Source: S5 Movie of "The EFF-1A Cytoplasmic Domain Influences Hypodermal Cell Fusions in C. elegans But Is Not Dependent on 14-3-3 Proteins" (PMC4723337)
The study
In C. elegans, many hypodermal (epidermal) cells fuse into large multinucleate cells such as hyp7, using the fusion protein EFF-1. The authors test what EFF-1's cytoplasmic tail, and the two worm 14-3-3 proteins FTT-2 and PAR-5, do in this process, by live imaging of mutants.

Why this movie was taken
It shows one embryo carrying the ftt-2(n4426Δ) deletion (null for one 14-3-3 protein). The only marker, shown in greyscale, is elt-3p::yfp, a diffusible cytoplasmic YFP made in a subset of hypodermal precursor cells; YFP can pass between cells if their cytoplasms become connected. Single panel, anterior left. Each image is a maximum-intensity projection of 27 spinning-disk confocal sections 1 µm apart through the whole embryo. Stacks were taken every 2.5 min; the printed clock runs from 0 to 260 min, and some frames appear to be repeated. Arrows added by the authors mark cells of interest. Scale bar 10 µm.

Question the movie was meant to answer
Without FTT-2, how does the YFP signal in the hypodermal cells behave over time, and does its distribution between neighbouring cells change?

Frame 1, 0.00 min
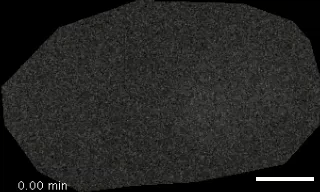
The C. elegans embryonic epidermis begins as separate hypodermal cells, each sealed by its own membrane. From other work, many of the dorsal and ventral cells fuse during elongation into the syncytium hyp7. EFF-1 drives this: when it is present on both apposed membranes, it merges them and a pore opens and widens until the cytoplasms are one. Because unwanted fusion would erase cell identities, where and when EFF-1 reaches the surface must be controlled. 14-3-3 proteins bind phosphorylated motifs on their partners, so FTT-2 might regulate EFF-1 through its cytoplasmic tail; PAR-5 could partly substitute for it here.

Soluble YFP, made only in elt-3-expressing precursors, tests this. A fusion should drain a bright cell into a dimmer neighbour, whereas new synthesis would brighten a cell without dimming the one beside it.

At present the embryo has no detectable hypodermal pattern: no cell outline rises above the grainy background, even after brightening. The elt-3 promoter is probably silent or only just active. A faint, diffuse elevation in the posterior half could be the first YFP or autofluorescence, perhaps from gut. Without visible cells, neither fusion nor developmental stage can be judged yet.

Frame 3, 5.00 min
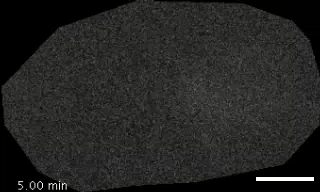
The hypodermal precursors still hold too little YFP to stand out as cells, but the reporter is probably starting to build up. The faint posterior glow persists through all three time points, centred just behind mid-embryo, and its excess over the anterior half grows by about half between 0 and 5 min while the anterior background stays level. That is a small rise, yet several times larger than the measuring noise, so it is probably real signal rather than flicker.

Five minutes is short for this reporter: after elt-3 turns on, YFP must be transcribed, translated and folded into its fluorescent form, so the signal should trail promoter activity. A rising glow leans toward new YFP, since gut autofluorescence should change little in this time, but the projection merges skin with deeper gut and cannot exclude it. Sharp-edged cells at the embryo's surface would favour YFP; granules along the midline would favour gut. Absence of visible spread says nothing yet about what losing FTT-2 does to EFF-1.

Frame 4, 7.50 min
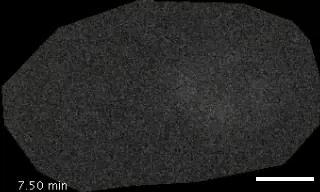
The hypodermal precursors appear to be starting to accumulate YFP. The posterior glow keeps rising, its excess over the anterior half now nearly twice that at 0 min, and it looks patchy, with a faint cell-sized patch just behind mid-embryo and perhaps one or two weaker ones. These would fit individual precursors making YFP at different rates, each keeping its own product behind an intact membrane. None has a definable edge, so I would call this the probable start of expression rather than count cells. The patches lie off a single midline row, and a steady rise leans toward new YFP over gut autofluorescence, but the projection cannot exclude either.

No bright cell sits beside a dim one, so there is no YFP gradient for a fusion pore to dissipate. Even if EFF-1 were merging cells without FTT-2, this reporter could not show it yet. Patches that persist and sharpen over the next time points would support YFP synthesis.

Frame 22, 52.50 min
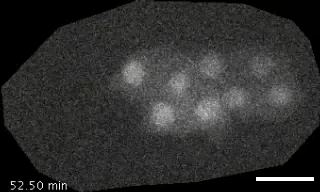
The hypodermal precursors have now clearly switched on elt-3, and each is filling with its own YFP. About four broad patches at 20 min became eight compact spots by 40–45 min, in two roughly lengthwise rows from mid-embryo to the posterior, and these kept brightening. This supports the early glow being YFP rather than gut. Between 20 and 22.5 min the foremost patch gives way to two spots, so the increase is probably partly a round of cell division, although the signal is too weak to follow every cell.

Each spot is about 4 µm wide with a dim halo, so these are probably nuclei: soluble YFP enters them, and a nucleus stands out within a thin, flat epidermal cell. From other work, dorsal epidermis starts intercalation as two rows of ten cells (PMC7151205); four per row suggests that only some cells express the reporter, that divisions remain, or both. Most nuclei shift slightly forward after 45 min, suggesting tissue or embryo movement.

No cell dims as its neighbour gains, and brightness stays uneven, so synthesis explains the rise. Yet separate nuclei do not prove separate cells, because a syncytium keeps its nuclei; early fusion remains untested.

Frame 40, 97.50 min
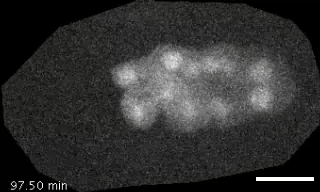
The hypodermal precursors divide in a staggered wave. Until about 82 min eight nuclei hold two lengthwise rows of four while cytoplasmic haze thickens between them. Between about 80 and 90 min the second nucleus of one row, and then that of the other, fades into this haze, as expected when the nuclear envelope breaks down in mitosis and YFP spreads through the cell. The front nucleus of one row stays single to 90 min and is replaced at 92.5 min by two smaller ones about 6 µm apart. The front nucleus of the other row elongates toward the midline at 95 min; by 97.5 min a small nucleus remains in front and a second spot lies near the midline.

About eleven nuclei are now visible where there were eight, which migration or rolling alone cannot produce. The rounded lobes and notches at the front and along one side fit cells rounding up and separating as daughters.

Because mitosis mixes nuclear and cytoplasmic YFP within each cell, the fading nuclei need no recipient and are not evidence of fusion. Brightness remains uneven between cells, so fusion without FTT-2 is still unproven. The front cells keep distinct outer borders at the notches.

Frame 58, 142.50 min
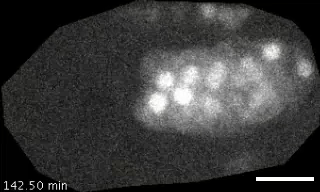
The hypodermal precursors finish dividing, then the dorsal cells draw into a more continuous sheet while their nuclei gather toward the midline. By 100–107 min the front cells' daughters have compact bright nuclei again and the hindmost bright nucleus also gives way to weaker ones, so at least twelve nuclei now replace the earlier eight. The notches between the front cells close by about 112–120 min, as daughters flatten back into the epithelium and perhaps begin to wedge between one another. From about 125 min the front pairs of nuclei converge while cytoplasmic YFP still extends well to either side. That fits nuclear movement within wide, intercalating cells, although embryo rotation may contribute and I see no clear midline crossing.

Other precursors switch on later: two posterior nuclei emerge and brighten from about 120–127 min, and weaker cells appear along the flanks. The dark strip separating flank cells from the sheet is probably seam epidermis, which from other work lacks elt-3 expression; the flank cells may be ventral hypodermis.

The closed notches are not evidence of fusion. The four front nuclei brighten more than those behind, arguing against complete YFP mixing across the sheet, though limited fusion remains possible. No donor dims beside a gaining recipient.

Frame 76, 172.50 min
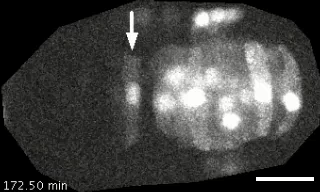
The dorsal hypodermal cells now appear as single, narrow cells lying crosswise over the back, the shape expected after intercalation. The two late-expressing posterior nuclei travel 6–7 µm from one flank toward the midline, while by 165 min cytoplasmic YFP marks their cells as strips reaching both flanks. The sheet's edges move much less, so nuclear migration within wide cells now looks likelier than embryo rotation alone, probably driven by motors on microtubules.

The cells also show borders that bear on fusion. The bright posterior strip keeps a sharp edge against dimmer neighbours from 165 to 172.5 min, so no wide pore has opened there; an open one should let YFP even out quickly. The arrowed cell, visible as a strip by 165 min, holds modest YFP and lies across a dark gap from the sheet, probably a non-expressing cell. It offers a sensitive test: brightening faster than synthesis could explain would suggest inflow. Within the central sheet, blurred borders leave fusion unresolved. Flank cells on one side brighten too, with no donor dimming, so synthesis suffices.

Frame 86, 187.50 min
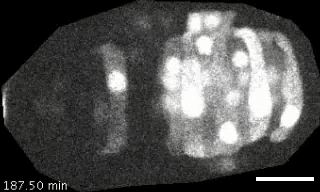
The dorsal hypodermal nuclei are now moving apart toward the flanks, as expected for contralateral migration across intercalated cells. Two travel 5–7 µm toward one flank and another about 2 µm toward the other. Opposite movements within the sheet favour active transport over embryo rotation, though I cannot tell which side each nucleus came from.

The precursors still behave largely as closed compartments. The posterior strip brightens yet keeps sharp borders against dimmer cytoplasm on either side, so a wide pore remains unlikely there. The arrowed cell also brightens, most clearly in its nucleus, while moving about 3 µm forward. The dark zone separating it from the sheet roughly triples in width, arguing against inflow from that side and favouring synthesis.

By 180 min YFP spans the former gap between the sheet and one group of flank cells. Cell overlap in the projection, spreading or new expression could explain this, as could fusion, but neither side dims, so I would not call it fusion.

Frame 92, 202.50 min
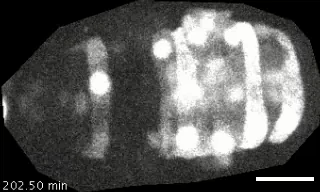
The dorsal hypodermal cells are finishing the separation of their nuclei to opposite flanks. From front to back, the bright nuclei now alternate sides, as expected if interdigitated cells from left and right each send their nucleus across. The front strip's nucleus travels about 6 µm, mostly between 192.5 and 197.5 min (close to 1 µm/min), then halts at the flank. This directed run and stop fits motor-driven transport along microtubules.

As that nucleus leaves, its cell shows as a bright strip with a sharp front border against a dimmer cell that has its own nucleus. That border lasts from about 192.5 to 202.5 min, and the posterior strip keeps both of its edges, so a wide fusion pore is unlikely at these contacts. The strips now saturate, which would hide modest YFP loss; the central sheet stays unresolved.

The arrowed cell moves another 3 µm forward and brightens modestly across a still wider dark zone, consistent with its own synthesis.

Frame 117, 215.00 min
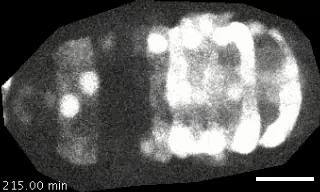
The arrowed anterior cell fuses with the cell in front of it, the first convincing fusion in this embryo. At 202.5 min the neighbour holds almost no YFP beyond a faint nucleus. By 207.5 min its nucleus is nearly as bright as the donor's, while the donor's cytoplasm and nucleus dim and the YFP-filled strip roughly doubles in width.

Donor loss matched by recipient gain argues against new synthesis, and the neighbour's pre-existing nucleus argues against division. YFP probably crossed a wide pore made by EFF-1, then plateaued as the cytoplasms equilibrated, leaving two nuclei in one compartment. I had treated this cell as a possible recipient; it is the donor.

Its rear border stays sharp, so this merger is local. The newly arrowed cell fronting the sheet still contrasts with the brighter strip behind it, so no wide pore is evident there. Fusion can therefore occur without FTT-2; whether it is early or excessive needs wild-type comparison.

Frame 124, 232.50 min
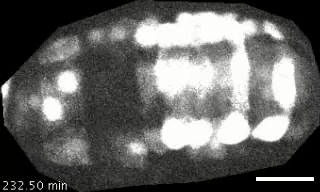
The dorsal hypodermal cells redistribute their cytoplasm, and near the end the sheet's front cell begins to fuse forward. YFP thins in a band on each side of the midline and pools dorsally and along the flanks. One band was already present in the sheet at 215 min; the opposite one dims by about a fifth by 225 min, and the hindmost strip follows, separating into midline and flank masses. That shared position suggests a mechanical cause. From other work, hypodermis thins where muscle underlies it, so muscle quadrants probably squeeze the cytoplasm aside.

In the sheet, the midline YFP spreads rearward by 220 min and the front strip loses its contrast with the cytoplasm behind. Fusion there is possible, but thinning and saturation could give the same picture. The posterior strip still contrasts with its neighbours, so no wide pore is evident there.

The dim front cell brightens until 230 min. By 232.5 min its YFP along one flank has fallen by about a third, while the pre-existing nucleus just ahead on that flank jumps in brightness. This paired loss and gain within one time point fits an opening EFF-1 pore better than late elt-3 expression. Weak nuclei ahead on the other flank brighten only gradually, consistent with synthesis.

The anterior pair of nuclei move about 3–4 µm forward together, consistent with stable fusion.

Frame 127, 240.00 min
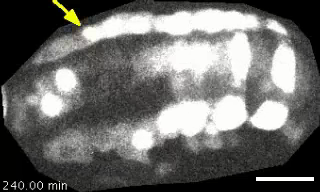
The dorsal hypodermal cells in front of the bright sheet fuse in sequence. Their nuclei sit alternately at the two flanks, but their thin cytoplasm spans the back, so these are crosswise dorsal cells rather than flank cells. The donor is the sheet's dim front cell, arrowed at 212.5 min: between 232.5 and 235 min it loses more YFP, the nucleus ahead on one flank stays bright as its cytoplasm fills, and the weak nucleus ahead on the opposite flank lights up within one time point. The dark zone across the back also brightens slightly and steadily. Loss beside gain this fast points to EFF-1 pores rather than late synthesis, with donor YFP diluted into a much larger volume.

By 240 min a third nucleus, newly arrowed, saturates and YFP runs continuously along that flank. The bright sheet probably joins too: its sharp front border blurs and dims while cytoplasm ahead brightens along both flanks. The embryo also rolls by about 1–2 µm after 237.5 min, so an edge-on view may exaggerate this last step.

The posterior strips keep sharp edges, so fusion without FTT-2 remains locally restricted.

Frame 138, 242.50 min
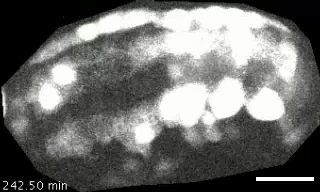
The hindmost dorsal hypodermal cells now appear to fuse, joining cells I had used as evidence that fusion stayed locally restricted. At 240 min a dim cell lay between the two bright posterior strips, with sharp borders on both sides. One time point later YFP fills its midline part, while the hindmost strip's midline mass falls from saturation to a patchy, blurred remnant. The thin cytoplasm over the probable muscle band also brightens, and its edge with the front strip disappears. Loss beside gain within 2.5 min fits EFF-1 pores that opened and widened quickly.

The embryo rolls a further 2 µm or so, but rolling alone would shift these borders, not erase them. The front strip may have fused too, though its core is saturated, which hides any loss. The flank masses stay bright and separate, perhaps because the thinned cytoplasm slows exchange with the midline.

The previously arrowed flank nucleus stays bright, consistent with its earlier fusion, although it still lies near the embryo's edge.

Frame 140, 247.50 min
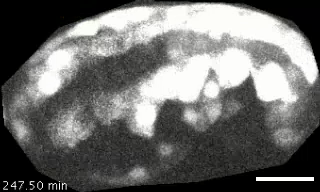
The hindmost dorsal hypodermal cells now behave as one compartment, which strengthens the case for fusion. At 242.5 min their thinned cytoplasm over the probable muscle band was still uneven, with a bright strip crossing it and a darker patch behind. By 245 min the strip no longer stands out, and by 247.5 min a fairly even band runs toward the tail. YFP levelling across former cell borders fits EFF-1 pores that have widened, without FTT-2. The band still ends sharply against a darker zone in front, which is probably the thin part of the front cells, since YFP lies both above and below it. Mixing between front and rear is therefore incomplete at this place.

The embryo also rolls, carrying the near-flank masses about 5 µm and the anterior nuclear pair about 2–3 µm dorsally. This turns the dorsal midline edge-on, so its continuous saturated ridge and regained posterior brightness could reflect overlap as well as inflow. The two front flank masses, separate before, now join above a notch, but saturation hides any border. Within that notch, a dim cell with a bright nucleus keeps sharp edges, so it has probably not fused.

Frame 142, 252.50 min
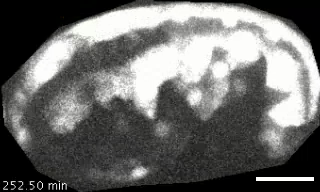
The flank hypodermis probably gains another fusion near the tail. Through 250 min a weakly labelled cell lies ventral to the hindmost flank mass; by 252.5 min saturated YFP fills this position and joins the mass around a dark wedge. Such a rise within one time point outpaces the earlier build-up by elt-3-driven synthesis and fits inflow through an EFF-1 pore. The donor's loss is hidden by saturation, and rolling may have turned bright cytoplasm into view.

Farther forward, the dim waist between the bright flank nucleus of the front cells and the sheet's front mass fills progressively, consistent with YFP equilibrating after their proposed fusion. The small notch cell stays dimmer than its neighbours around its bright nucleus, so it has probably not fused widely.

The embryo rolls about 3–4 µm, evenly over the two intervals. The anterior nuclear pair now lies within one saturated body, but edge-on overlap could produce this without new fusion. FTT-2 loss still permits local fusion, while some borders persist.

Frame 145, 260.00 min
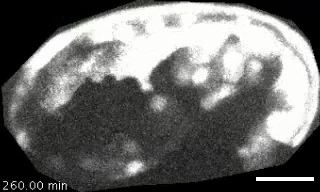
The dorsal hypodermis keeps sharing YFP forward, probably as the bright sheet joins the dim cytoplasm in front of it. The dark zone between the dorsal ridge and flank masses is first crossed by bright bridges at 257.5 min, then breaks into isolated patches by 260 min as the bright front advances roughly 8 µm. Near-surface nuclei also move about 4 µm dorsally, so rolling must compress part of this zone. Rolling alone explains the new bridges less well, but saturation hides any donor loss.

Ventrally, a weak nucleus behind the notch cell brightens sharply between 257.5 and 260 min. That speed fits inflow better than elt-3-driven synthesis, though its cytoplasm stays dim and no donor is evident. A more anterior weak nucleus and the dim tail cell beside the saturated mass remain distinct, so they have probably not fused widely.

Without FTT-2, then, YFP passes from separate cells to a largely continuous dorsal hypodermis; whether fusion is excessive requires wild-type comparison.

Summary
Hypodermal precursors begin as separate cells, and EFF-1, known from other work, merges many into syncytia. Cytoplasmic YFP reports when their contents become connected. A faint posterior glow rose from the first minutes, and by 45 min elt-3 expression had filled eight nuclei, in two rows, with YFP. Between about 80 and 107 min these cells divided in a staggered wave, leaving at least twelve nuclei. By 172.5 min the dorsal cells had become crosswise strips, fitting intercalation, while nuclei gathered toward the midline. Between about 180 and 202.5 min nuclei separated toward opposite flanks, yet several strips kept sharp borders.

Redistribution between cells then began. An anterior cell shared its YFP with its front neighbour between 202.5 and 207.5 min. The sheet's dim front cell drained into crosswise cells ahead from 230 to 235 min, the sheet itself probably joined by 240 min, and the hindmost dorsal cells fused by 242.5–247.5 min. By 260 min a largely continuous bright domain covered the back, although rolling and saturation exaggerate its continuity.

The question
Without FTT-2, YFP first accumulates unevenly in separate cells, then passes between neighbours, so the distribution does change. The movie answers this part clearly. The best evidence is 202.5–207.5 min, when the donor dims as its neighbour's existing nucleus brightens, and 230–235 min, when the front cell dims as nuclei ahead on both flanks light up. Border loss at 240–242.5 min supports further fusion. Transfers after 250 min are less certain because of saturation, rolling and projection overlap.

Whether FTT-2 restrains fusion is not answered by this movie alone. The study's wild-type movie with the same reporter shows a similar order: a dim front cell drains forward, the bright sheet joins it, then posterior cells fuse. There the first two steps are about 20 min apart, against about 5–10 min here. That is one embryo each, without a shared clock or staging, so it is a lead rather than proof of early or excessive fusion.

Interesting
1. *Nuclear transport precedes detectable fusion.* Dorsal nuclei moved at nearly 1 µm/min and stopped at the flanks by 202.5 min, while some borders remained sharp. From other work, hyp7 precursor nuclei cross the midline at about this speed, driven mainly by kinesin-1, before the cells fuse (PMC13224763), so this step probably does not need FTT-2. I am fairly sure of the movement, less of the order within the saturated sheet. Track nuclei with a membrane marker in wild type, *ftt-2* and *eff-1* mutants.

2. *Cytoplasm thins in aligned bands.* YFP thinned beside the midline across several cells, on one side before 215 min and more deeply on both by 225 min. Similar bands appear in the wild-type movie, so they probably do not result from losing FTT-2. Underlying muscle may compress the epidermis, and the thin zone may slow mixing. The pattern is clear, the cause a guess. Label muscle and membranes, disrupt muscle attachment, and photobleach YFP across a band.

3. *Fusion appears local and staggered.* The anterior pair connected well before the hindmost cells, and a small notch cell still seemed separate late on. Cells may differ in surface EFF-1. I am moderately sure, since saturation hides some transfers. Image tagged EFF-1 with membranes at lower exposure, and photoconvert single cells' cytoplasm.

